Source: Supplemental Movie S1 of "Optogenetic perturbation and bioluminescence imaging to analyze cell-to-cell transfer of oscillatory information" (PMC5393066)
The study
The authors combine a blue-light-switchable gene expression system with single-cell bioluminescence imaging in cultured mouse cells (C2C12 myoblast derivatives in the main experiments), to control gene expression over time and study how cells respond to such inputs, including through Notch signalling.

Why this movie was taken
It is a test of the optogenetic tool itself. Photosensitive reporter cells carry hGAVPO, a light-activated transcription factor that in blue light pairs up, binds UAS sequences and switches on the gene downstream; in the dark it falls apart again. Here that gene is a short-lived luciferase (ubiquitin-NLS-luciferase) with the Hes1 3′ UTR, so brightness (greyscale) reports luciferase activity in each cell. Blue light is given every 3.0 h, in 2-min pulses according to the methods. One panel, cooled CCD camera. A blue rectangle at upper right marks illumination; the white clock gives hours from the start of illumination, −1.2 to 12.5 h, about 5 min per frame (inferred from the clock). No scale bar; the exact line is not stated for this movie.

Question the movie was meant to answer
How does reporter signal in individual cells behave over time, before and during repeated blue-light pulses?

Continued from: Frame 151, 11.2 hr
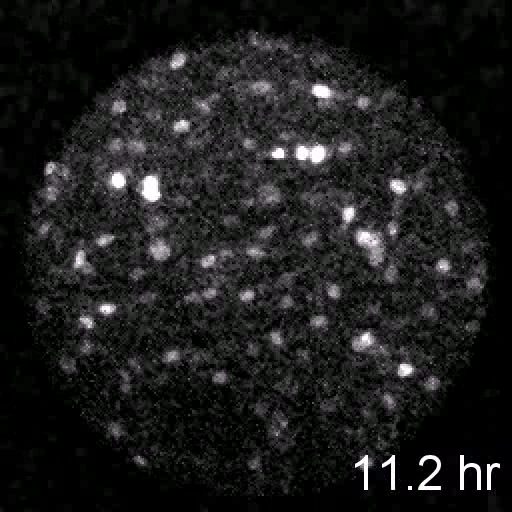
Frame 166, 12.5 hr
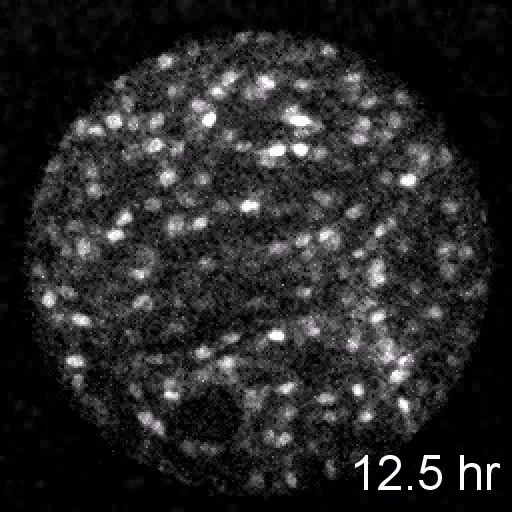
The cells clear their fourth response almost completely, then answer a fifth pulse at 12.0 h. Proteasomal removal of luciferase still dominates through 12.2 h, when only a few nuclei remain visible. By 12.5 h nuclei glow across the field, with the familiar lag and a rise at least as strong as at the same delay after most earlier pulses. That near-empty baseline means most of this light is newly made enzyme. The rise is still under way, so whether this peak would continue the decline of the first four is unseen.

The last survivors are again groups: the two-lobed signal resolves by 11.4 h into two nuclei that separate and dim in step, as daughters sharing enzyme and mRNA might. By 12.5 h, nuclei at the pair's positions differ, one bright and one grey, as do those along the row of three. If these are the same cells, shared decay did not ensure equal re-induction; perhaps bursts of transcription differ.

The dark gap is now about half its original area, and nuclei glow where no signal appeared after earlier pulses. A sharply bounded dark patch remains within it, even darker than its glowing surroundings, which favours absence of cells there and entry of cells around it.

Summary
These mouse cells, probably C2C12 derivatives, turn brief blue light into pulses of gene expression. Light pairs hGAVPO, which binds UAS and drives transcription of luciferase; ubiquitin sends the enzyme to proteasomes, and the Hes1 3′ UTR should keep its mRNA short-lived. The population stayed dark from −1.2 h to the first pulse, apart from a few faint, persistent spots that probably mark leaky cells. Nuclei then emerged faintly by about 0.2 h, glowed clearly by 0.5 h and levelled off near 1.1-1.3 h. Output outlasted the light, probably because hGAVPO pairs separate slowly and mRNA persists. Proteasomal removal then outpaced synthesis, halving the signal in about 30-40 minutes late in the fall, and most nuclei were near background by 2.9 h. Pulses at 3, 6 and 9 h restarted similar cycles, peaking about 1.1-1.2 h after light, and a pulse at 12 h began a fifth. Timing repeated but strength did not: nuclei near the display ceiling at each peak fell from 76% to 63, 54 and 43%, while the number responding held steady or rose. Early recovery came before any obvious rise because old enzyme was still being cleared. Cells differed in brightness, timing and leftover signal, and they migrated throughout.

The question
Single cells stay dark or nearly so before light, then rise and fall after each pulse, broadly in step but with unequal strength and timing. The movie answers this clearly for the population pattern: compare −1.2 h (dark), 0.7 h (strong response), 5.9 h (near-baseline trough), 3.5 h (second rise) and 12.5 h (fifth rise, still incomplete). For individual cells the answer is partial. Some can be followed through a pulse or two, but migration, overlap and fading into background break identities between cycles. Display saturation hides the brightest peaks, so it understates the decline over the first four pulses rather than causing it. The movie does not show whether hGAVPO, transcription, luciferin or focus lies behind that decline. Without an unpulsed control, the repeated timing supports light-driven induction strongly but does not prove it alone. In other cells, 2-min pulses and the same reporter design with a related Vivid switch gave a peak about 1.5 h after light and oscillations at a 3 h period (PMC10721950).

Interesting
Bright survivors at troughs are often pairs, as at 2.9 and 5.9 h. Several arise from a nucleus that goes diffuse, turns compact and then splits, as near 2.0 h and 10.2 h, which fits division; at least one pair at 5.9 h may be neighbours that overlapped and parted. Recently divided cells might degrade luciferase more slowly or start with more. Moderate confidence that some divide, low in why they stay bright. Test with a far-red histone marker, whose excitation should spare Vivid, and measure enzyme decay after blocking translation in cells of known cycle stage.

Nuclei of apparent sisters sometimes dim together yet re-brighten unequally, as by 12.5 h. Shared contents may set decay while transcription bursts set re-induction. Low confidence, since kinship and tracking are uncertain. Test with lineage tracking, live imaging of UAS transcripts and hGAVPO levels in each sister.

The dark gap keeps its size through the second pulse, then shrinks to about half its area by 12.5 h, with glowing nuclei where it was silent. Cells probably crawl in. Moderate confidence; previously silent cells beginning to respond is the alternative. Test with a constitutive far-red marker, and block division to separate migration from proliferation.

